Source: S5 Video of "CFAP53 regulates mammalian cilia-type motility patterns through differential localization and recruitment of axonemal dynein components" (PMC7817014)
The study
The authors made mice lacking the Cfap53 gene and compared different kinds of motile cilia and sperm flagella in mutant and control animals, using high-speed imaging, immunostaining, electron microscopy and biochemistry.

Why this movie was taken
It is the control recording of sperm from a wild-type (Cfap53+/+) male mouse, paired with a separate movie of sperm from Cfap53-/- males. It is a single greyscale panel of transmitted-light appearance; no fluorescent marker is mentioned. Recorded at 200 frames per second and played at 20 frames per second (10 times slowed); if every file frame is one recorded frame, frames are 5 ms apart and the 250 frames cover about 1.25 s. No clock, scale bar or labels are visible in the frames seen, and the paper gives no scale, medium or temperature for the sperm recordings.

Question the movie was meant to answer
What movement, if any, do the sperm and their tails show in this genotype, for comparison with the mutant?

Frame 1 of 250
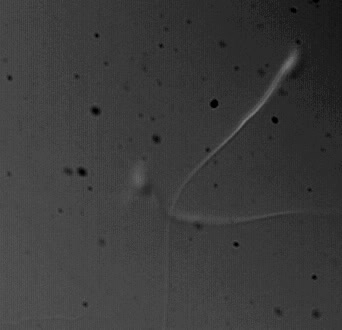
The system is mouse sperm, each a hook-shaped head driven by one long flagellum. Inside the flagellum, dynein motors on nine outer microtubule doublets burn ATP to slide neighbouring doublets past each other. Because the doublets are tethered at the base and cross-linked, sliding becomes bending, and alternating activity on opposite sides sends waves toward the tip. In mammalian sperm, mitochondria sheathe the midpiece, while outer dense fibres stiffen the tail and a fibrous sheath surrounds the principal piece. These are wild-type cells with CFAP53 intact, so the recording sets the normal beat against which its loss is judged.

At this instant, two unlabelled flagellar segments meet at a sharp angle, each gently curved. The nearly horizontal one is thicker near the junction and tapers away from it, as expected where midpiece gives way to principal piece. A defocused body beside the junction is probably its head. The oblique segment thickens at its far end, so it may belong to a second sperm crossing the first, though one folded tail cannot be excluded. Fainter threads nearby could be other tails. The blur suggests that parts lie at different depths. A single still cannot show beating; the next frames, milliseconds apart, must reveal whether these bends travel.

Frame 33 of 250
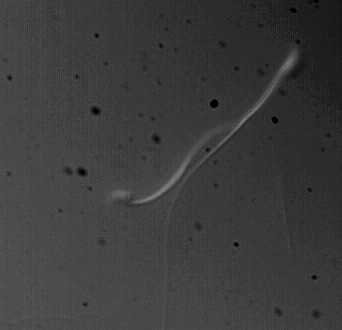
One sperm is beating vigorously: its head swings out and back while bends travel down its tail. A deep U behind the head moves tipward, the neck curves the other way, and the shaft pulls almost straight. About 85 ms after the U, near twelve strokes per second, a deep arch forms behind the head on the opposite side. By about 130 ms that arch has moved down the tail and the proximal flagellum curves back again, giving an S shape. Dynein activity is probably switching between opposing sides of the axoneme. The deep bend's change of side after a nearly straight posture could be a real switch of bias or a half-roll of the cell. Parts of the tail fade from focus, so it does move in depth. The head's swing is expected from reaction forces on a small free cell, and it has made little net advance.

The oblique flagellum belongs to a second sperm, as does the faint thread running down from the crossing, settling the question of a folded tail. It holds its shape throughout, so it is probably dead, quiescent or stuck; wild-type samples commonly include such cells.

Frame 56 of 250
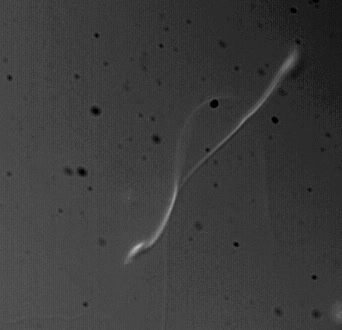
The motile sperm completes about one beat cycle, passing from an S-shaped tail back to an S in roughly 90 ms, or near eleven beats per second. The tail first straightens, then a bend forms just behind the head within about 15 ms. It deepens into a C on the same side as the arch before it and travels tipward, swinging the head under the tail, before the proximal flagellum abruptly reverses and throws the head back. Dynein sliding is probably starting each bend near the base, with its activity passed along the axoneme and then switched to opposing doublets.

The C bend is much deeper than the reverse bend, so the cell mostly turns about its mid-tail, with little forward travel. Calcium-dependent bias in dynein activity is a known source of such asymmetry in mammalian sperm, though untested here. The head sharpens as it swings back, supporting movement in depth.

The oblique sperm remains still. The faint thread that shifts and bends beyond it is probably the motile cell's own distal tail, since the earlier U could be followed from the head to that far side.

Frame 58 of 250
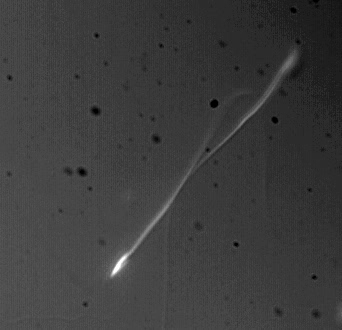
The motile sperm is unbending: within 10 ms its S-shaped flagellum opens into an almost straight shaft behind the head. The proximal curve and the kink at the neck flatten together, while the opposite bend survives only as a faint hook farther toward the tip. This is probably the crossover between strokes, when dyneins on one side of the axoneme lose their dominance before the other side takes over. Elastic recoil of the outer dense fibres, stiffest near the head, could speed the straightening.

The head shoots outward by roughly two-thirds of its length, but the visible distal tail shifts the opposite way, so most of this is extension rather than swimming. The head also becomes narrow and very bright, consistent with the flat head rolling toward edge-on, though coming into focus could contribute.

The oblique sperm does not move even as the beating tail sweeps across it, so it is probably stuck or lying at another depth.

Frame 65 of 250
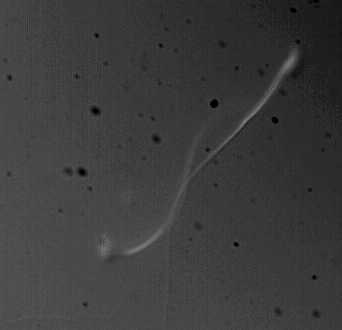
The motile sperm starts its next deep stroke from the base, but on the side opposite to the last one. The flagellum finishes straightening and pushes the head to its farthest reach, then within about 10 ms a new bend forms just behind the head and deepens, curving against the old C still visible farther down the tail. It has the same sense as the shallow reverse bend that had just flattened, so this is not a simple return stroke. A half-roll would mirror the bend in this way; a change in which doublets dominate is the alternative. In other recordings mouse sperm roll when the flagellum is straight and the head briefly bright (PMC4354980), which is what happened here. The distal axoneme keeps its older curvature because bends take time to travel.

As the bend forms, the head swings sideways and the tail beyond the crossing shifts, as expected for a free cell. The narrow, bright head becomes broad and dim and the neck fades, consistent with rolling from edge-on toward its flat face, with tilt out of focus contributing.

All this takes about 25 ms. The oblique sperm stays still.

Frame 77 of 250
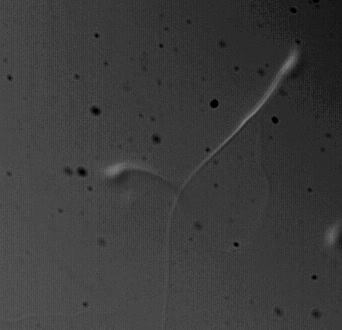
The motile sperm completes the deep stroke it has just begun: the bend behind the head travels toward the tail tip while an opposite bend forms in its place. The flagellum curls into a C, then the curve moves progressively farther from the head as the tail sweeps away from the stationary sperm. In the last 15 ms or so the proximal flagellum reverses and arches the other way, restoring an S about 85 ms after the previous one, though mirrored. That supports a regular beat near twelve per second. Sliding has probably switched to opposing doublets near the base while the older bend continues distally. Because this deep stroke lies on the side opposite to the last, it turns the cell back rather than farther round.

The head swings about three of its lengths sideways, mostly in reaction to the tail. The midpiece fades mid-stroke and returns, so the beat probably has a component in depth.

The stationary sperm still holds its shape. A blurred body entering at the edge is probably another sperm's head.

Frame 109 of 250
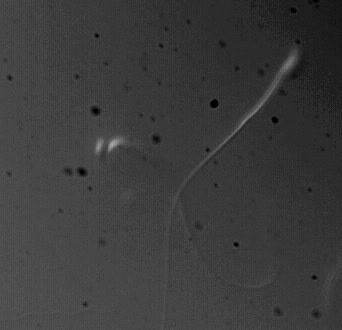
The motile sperm runs through another bend cycle, and this one shows a bend travelling far along the tail. From the S shape, its flagellum reverses within about 20 ms and folds into a deep U some 25 ms later, on the same side as the previous deep stroke. The bend then moves tipward while the proximal flagellum straightens and arches the other way, restoring an S at about 85 ms. That timing matches the earlier cycle, so dynein switching is probably keeping a steady rhythm. The U is continuous with the faint tail beyond the stationary sperm, confirming that this tail is the motile cell's own distal flagellum.

The proximal flagellum next straightens almost completely, but the following bend arches behind the head on the side opposite to the U. This repeats the earlier sequence of reverse bend, straight shaft and deep bend of changed side, again after two deep strokes. A half-roll about every second beat would explain it, and the fading midpiece and changing head shape are consistent with rolling. The head swings widely yet ends near its starting point, so vigorous beating still yields little net progress.

Another sperm is moving at the edge: its head left and a curved tail now appears.

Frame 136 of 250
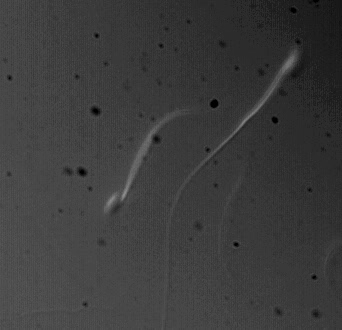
The motile sperm reverses its proximal bend, then builds another deep stroke and passes it down the tail. The midpiece straightens within about 20 ms and curves the opposite way some 20 ms later. It then re-arches and tightens into a C while the head swings under the tail. By now the bend has left the neck and the midpiece trails straight behind the head, as expected when sliding starts near the base and propagates tipward. The early arch recurs after about 75 ms, on the same side and with the head almost where it was, so the rhythm holds, still with little progress.

The head's sickle outline curves toward the inside of the C and stays that way through several frames, arguing against a roll within this stroke. In the earlier U, of opposite side, the head tip also seemed to lean toward the inside. The head outline is therefore mirrored along with the bend, favouring a roll between the two and a deep bend that is always pro-hook. The faint distal tail sweeps in step with these strokes. The edge sperm's tail leaves and reappears, so it too is motile; the oblique one remains still.

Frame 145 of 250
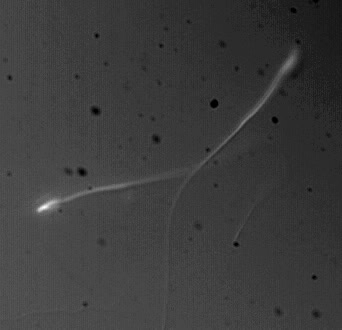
The motile sperm makes its reverse stroke and extends fully. Within about 15 ms the straight midpiece bends the other way behind the head while the older C bend persists farther down, giving the S again. Over the next 20 ms this reverse bend broadens and shallows until the proximal flagellum is nearly straight. It never approaches the depth of the C, so the asymmetry within this cycle holds, probably because one set of doublets slides more strongly or longer.

A slight opposite curve remains behind the head, too small to show whether the next stroke has begun. The faint distal tail keeps shifting beyond the stationary sperm, so the older bend is still travelling tipward.

The head moves nearly three of its lengths outward, mostly through extension. It changes from broad and dim to narrow and very bright near full reach, as in an earlier extension that preceded a change of side. In other mouse sperm each beat brings such a bright-head roll attempt, not always completed (PMC4354980), so a roll may be under way here, though focus and direction-dependent contrast may contribute. The edge sperm's tail has left view again.

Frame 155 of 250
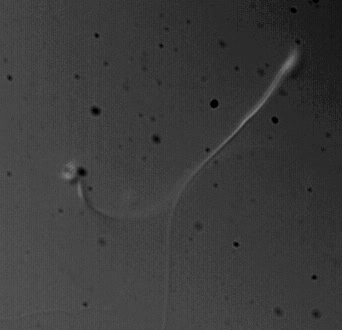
The motile sperm begins another deep stroke, building the bend quickly at its base and then extending it down the tail. The midpiece becomes straight within 10 ms, and a shallow bend behind the head is clear by 20 ms. Over the next 10 ms it tightens sharply, turning the neck through roughly a right angle and swinging the head up. The head then almost stops for about 10 ms while the C broadens and shifts tipward. Sliding near the neck has probably reached its limit for this stroke, perhaps resisted by stiff outer dense fibres, while dyneins farther along continue the wave.

This C bends to the side opposite to the previous deep C, the fourth such change, and again it follows a straight shaft and, as at the second, a very bright head. The changes have come about 170 ms apart, every second beat, as expected if the cell rolls half a turn each time while the same doublets keep the stronger stroke.

As the C forms, the narrow, bright head becomes broad and dim and the midpiece fades, repeating the earlier sequence. That favours a roll locked to the beat, with focus contributing. The distal tail shifts and fades from view, while the stationary sperm is essentially unchanged.

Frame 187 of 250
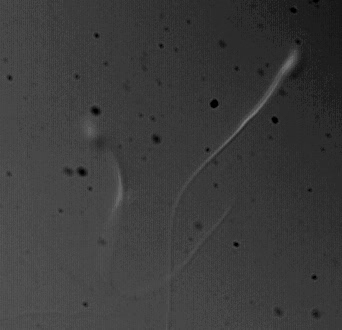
The motile sperm completes a reverse stroke, another deep C and the next reversal, but for much of this time its head is swung much less. By about 25 ms the midpiece has reversed while the old C persists distally; about 15 ms later it is nearly straight. A new C then forms and deepens on the same side as the last, its curve moving tipward with an opposite bend ahead of it. Finally the midpiece straightens and arches the other way, restoring an S about 100 to 110 ms after the last, somewhat longer than before. Dynein switching is probably still rhythmic.

For about 90 ms the head stays within roughly its own length while the tail sweeps; then it shifts about two lengths as the neck unbends. Brief drag on the surface could explain this, as could movement in depth. Attachment stops tethered mouse sperm from rolling (PMC4354980), so drag would also hinder a change of side.

The midpiece blurs and resharpens separately from the head, supporting a tilted beat. The head's earlier mottling came partly from a fixed speck, weakening it as evidence for rolling. The stationary sperm keeps its shape, its tail drifting by only about a tenth of a head length.

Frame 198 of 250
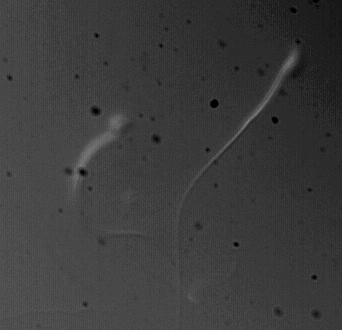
The motile sperm straightens out of its S and starts another deep stroke. Within about 15 ms the arch behind the head slides tipward and flattens, leaving the proximal flagellum almost straight. The midpiece then bends the opposite way and, by 45 ms, this curve has deepened into a C reaching farther down the tail, on the same side as the two deep strokes before it. The older bend moves into the faint distal tail, which sweeps downward. Dyneins on the opposing side have probably taken over near the base while the previous wave finishes its run. If the cell rolled every second beat before, that pattern has now lapsed.

The head first extends about one length, then swings roughly two lengths toward the stationary sperm, so the restricted head movement was temporary. The midpiece blurs again, supporting movement in depth.

The stationary sperm now changes: its lower tail shifts sideways by up to half a head length as a bend of the beating tail passes over it, while its head barely moves. It shows no travelling bend, so it is probably being pushed passively, by contact or by flow close to the bend. It is therefore not wholly immobile; its head may be anchored, its tail loose.

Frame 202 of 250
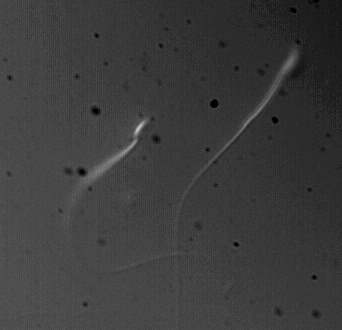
The motile sperm ends its C stroke and starts the reverse one, again from the base. Within about 15 ms, its curved midpiece straightens and the C moves tipward into the tail beyond it. A small curve in the opposite direction appears just behind the head. Dyneins on the opposing doublets have probably begun to dominate near the neck, while the older bend still travels distally. Recoil of the stiff outer dense fibres may help the rapid unbending.

The head moves outward by about one length and, over the last two recorded frames, changes from broad and dim to narrow and bright. The proximal midpiece sharpens with it, so the whole front of the cell probably tilts or rises into focus as it extends, as in earlier strokes.

The faint distal tail sweeps farther downward and now crosses the stationary sperm's tail, which eases back only slightly from its new position. This crossing without further displacement suggests that the two lie at different depths now, but it does not show whether contact or flow caused the earlier push.

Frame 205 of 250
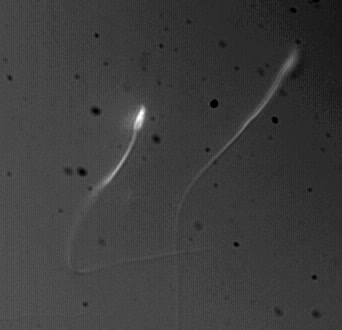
The motile sperm builds its reverse bend while the older C bend continues toward the tip. Within about 10 ms the small curve behind the head spreads down the midpiece into a smooth arch. Opposing dyneins are probably now sliding doublets along more of the proximal axoneme, while the distal region still carries the previous stroke.

That older bend is now a tight hook far down the tail, with the nearly straight end beyond it crossing the stationary sperm. Because the flagellum can now be followed almost continuously from head to hook to distal end, it firmly confirms that the faint tail belongs to this cell. The thin distal tail is known to be more flexible than the midpiece, which could allow such a tight curve, though better focus also makes it clearer.

The head turns outward and its kink with the midpiece straightens as it brightens sharply, again suggesting tilt or a rise into focus. The stationary sperm is unchanged.

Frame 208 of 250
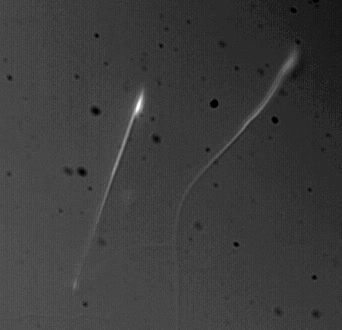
The motile sperm relaxes the shallow arch of its reverse stroke and reaches full extension. Over about 15 ms the arch flattens along its whole length, leaving a nearly straight shaft from the neck to the old C bend. Opposing dyneins near the base are probably close to balance between strokes, with recoil of the outer dense fibres helping to straighten the shaft. The head moves out by about two-thirds of its length, mostly through this unbending.

The old bend sharpens into a tight kink and moves slightly tipward. Beyond it, the previously straight tail end develops a low arch that shifts toward the tip within 10 ms, then almost vanishes. This could be active bending arriving late, or the thin end buckling against drag as the shaft pushes out. The bright spot left at the kink suggests that the tail turns in depth there, so the missing end is probably out of focus. The stationary sperm is essentially unchanged.

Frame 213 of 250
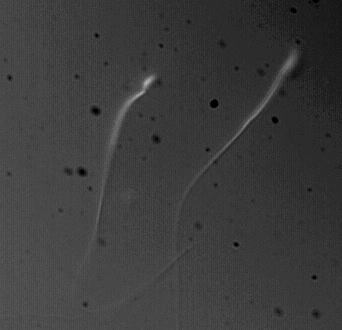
The motile sperm finishes its reverse stroke and launches the next deep stroke from the base. The head makes one last outward push of about half its length. Within the next 15 ms a bend opposite to the fading reverse arch appears behind the head and deepens fast, turning the neck sharply toward the stationary sperm while the head barely travels. It curves to the same side as the three deep strokes before it, so the straight shaft and very bright head did not bring a change of side this time. In other mouse sperm, too, a bright head can mark a roll that is attempted but not completed (PMC4354980). The stroke starts about 80 ms after the last deep one, which keeps the rhythm. The leftover reverse curve slips down the shaft and flattens.

Meanwhile the tight distal kink opens into a broad curve, and the tail end reappears as a long, slanting segment crossing the stationary sperm. This supports the idea that it had only left focus. The straightened shaft may have relieved compression there, though active bending could also contribute.

The head dims and the midpiece blurs as the bend forms, again suggesting tilt in depth. The stationary sperm is unchanged.

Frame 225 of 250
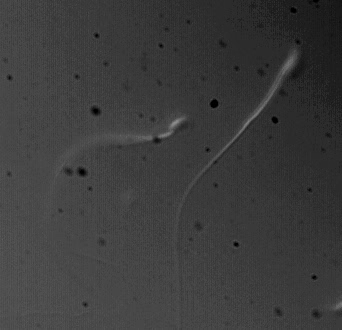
The motile sperm completes its deep stroke and starts the reverse one from the base. Over about 25 ms the C bend deepens until the midpiece arches over and the head swings toward the stationary sperm. The C then shifts tipward and broadens. The proximal midpiece straightens within about 15 ms, and a shallow opposite curve now appears behind the head, about 90 ms after the last such reversal. Opposing dyneins have probably taken over near the neck again, within the earlier range of cycle times.

Farther down, the previous strokes' bends run out: the reverse curve slides along the shaft, while the older C shrinks to a small hook and then disappears, either reaching the tip or leaving focus.

The arch is sharp while the head dims; later the head and neck sharpen while the arch blurs. This opposite change favours a seesaw-like tilt in depth over the whole cell rising together. The stationary sperm is essentially unchanged, and a bright body re-enters at the edge, probably the other motile sperm.

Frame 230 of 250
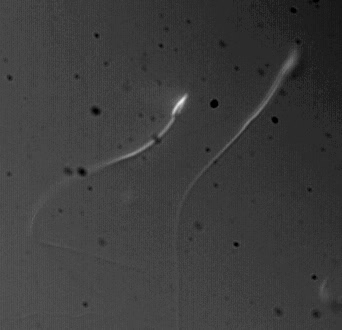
The motile sperm spreads its reverse bend from the neck along the midpiece while passing the older C bend down its tail. Over about 20 ms the small curve behind the head grows into a long, shallow arch. Meanwhile the C narrows into a hook far down the tail, with a nearly straight end trailing beyond it. Opposing dyneins are probably bending progressively more of the proximal axoneme as the previous wave runs on. This closely repeats the posture of about 100 ms ago, so the rhythm and the deep-C, shallow-reverse asymmetry persist. The whole posture is rotated from that earlier one, so these same-sided strokes are steadily turning the cell.

The head swings outward by about one length as the distal midpiece sweeps the other way, pivoting around a nearly fixed region behind the neck, as expected for a free cell balancing drag along its length. Head and midpiece sharpen together, again fitting tilt into focus.

The edge sperm moves farther into view, bends sharply and changes posture within one step, supporting its motility. The stationary sperm is unchanged.

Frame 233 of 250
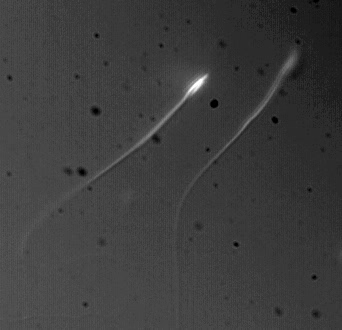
The motile sperm finishes its reverse stroke by unbending to near-full extension. Over 15 ms the shallow arch flattens from the neck down the midpiece, and the kink where the head meets the tail almost disappears. Dyneins on the two sides near the base are probably approaching balance before the next deep stroke, while elastic recoil of the outer dense fibres helps straighten the shaft.

The head travels about one length outward, speeding up with each step, while the old C bend shifts the opposite way toward the tip. The two ends move apart, so this is mainly extension rather than swimming. It repeats the extension of about 100 ms ago, supporting a regular beat, but the cell has turned about 28 degrees clockwise since then. Over the same-sided deep strokes the turning adds up to about 150 degrees, as expected from an asymmetric beat without rolling.

This time the distal bend stays rounded rather than sharpening into a kink, and the tail end beyond it fades within 10 ms, probably by leaving focus. The head brightens again as it extends, fitting tilt or another roll attempt. The edge sperm moves almost out of view; the stationary one is unchanged.

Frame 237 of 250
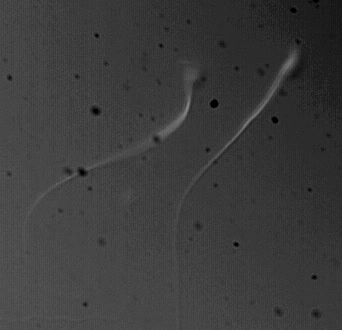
The motile sperm reaches full extension, then rapidly starts a new bend at its base. The flagellum first straightens almost completely. Within about 10 ms a bend forms behind the head and turns the neck by roughly 50 degrees, away from the stationary sperm, while the head draws back only about half its length. Dyneins near the neck have probably regained dominance on one side, about 95 ms after the previous deep stroke began. This bend opposes the older one still far down the tail but matches the slight reverse curve left in the shaft just before. It therefore lies on the side opposite to the last four deep strokes, the same change that followed earlier full extensions. The straight shaft and very bright head just before it make a completed half-roll the likely cause, though a switch of dynein bias would look similar.

The head and mid-shaft blur while the neck bend and distal tail are sharp. This alternation along the tail suggests curvature in depth, so a simple seesaw tilt is incomplete. The edge sperm leaves view; the stationary one is unchanged.

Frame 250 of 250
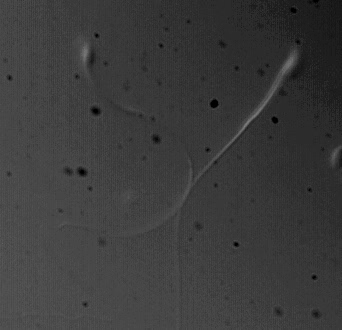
The motile sperm folds into a deep U, passes that bend down its tail and starts the opposite stroke. The new neck bend deepens for about 30 ms, swinging the head about four of its lengths away from the stationary sperm. The U then travels tipward, the midpiece straightens and by about 45 ms curves oppositely, while the older distal bend shrinks toward the tip. Dyneins on opposing doublets have probably switched near the base again.

This fold curves against the older C, the fifth change of side for the deep bend. The head's hooked outline points into the fold, as it seemed to in earlier folds on either side. That favours a half-roll of a cell with a constant pro-hook bias over a reversal of the bias itself. Stretches of tail fade mainly at one orientation, so direction-dependent contrast may explain some of what I read as tilt.

The stationary sperm keeps its shape as the beating tail crosses it, and another sperm's head re-enters at the edge. The recording ends with this wild-type flagellum still beating vigorously, the comparison needed for the mutant.

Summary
Each mouse sperm is driven by one flagellum, in which dyneins slide neighbouring microtubule doublets and structural restraints turn the sliding into bends. One wild-type sperm beat throughout the recording. Every fifth frame of the file is a repeat, so 200 recorded frames cover about 1.0 s rather than 1.25 s. Bends formed behind its head and travelled tipward while opposite bends replaced them, as expected if dynein activity switches between sides. Deep strokes began every 70–105 ms, on average about 85 ms, or near 12 per second. Each was followed by a shallower reverse bend. The deep bend changed side five times, near 0.08, 0.24, 0.42, 0.59 and 0.94 s, each time after the shaft had straightened; this probably reflects half-rolls of the cell. While sides alternated, the cell turned back and forth. From 0.59 to 0.94 s four deep strokes stayed on one side and the cell turned about 150° clockwise. The head was swung less around 0.61–0.70 s. Net progress was small beside these swings. A second sperm showed no beat, and another moved at the edge.

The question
The movie answers clearly that wild-type sperm can beat vigorously, with repeated bends travelling from neck to tip. Frames 58–77 show straightening, bend formation and travel; 202–213 follow the old bend distally while the next forms; 237–250 show a deep fold and reversal. The edge sperm changed posture around frames 225–233, so it is also motile. The answer is only partial for the genotype as a whole: one cell is followed well, one does not beat, and one is glimpsed. Swimming speed and the motile fraction cannot be judged. The movie alone cannot show what CFAP53 does; that needs the mutant recordings.

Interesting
1. The deep bend changed side about every second beat, with a straight shaft and often a bright head between. Other mouse sperm roll in this posture (PMC4354980). The head's hook seems to face the inside of the deep bend on both sides, suggesting one constant pro-hook bias. Confidence is high for the side changes, moderate for rolling. High-speed three-dimensional tracking of hook and flagellum would test it.

2. The one-sided, turning stretch began as the head lingered in place. In other mouse sperm, attachment blocks rolling, and cells that do not roll swim in circles (PMC4354980). Transient sticking may therefore have interrupted rolling, but it would not explain why the lapse outlasted the head's pause. Confidence is low for the cause. Compare free and tethered sperm. The deep asymmetric bends resemble hyperactivation, but a hyperactivated example in that study beat at only 3.7 per second; calcium imaging and CatSper inhibition would help decide.

3. The non-beating sperm's tail shifted sideways by up to half a head length, mostly between frames 187 and 198 as the beating tail passed over it, and stayed displaced, while its head barely moved. It may be held near the head, with little elastic return or a new attachment. Confidence is high for the shift, low for the mechanism. Viability staining, particle tracking of flow and gentle micropipette displacement would test this.

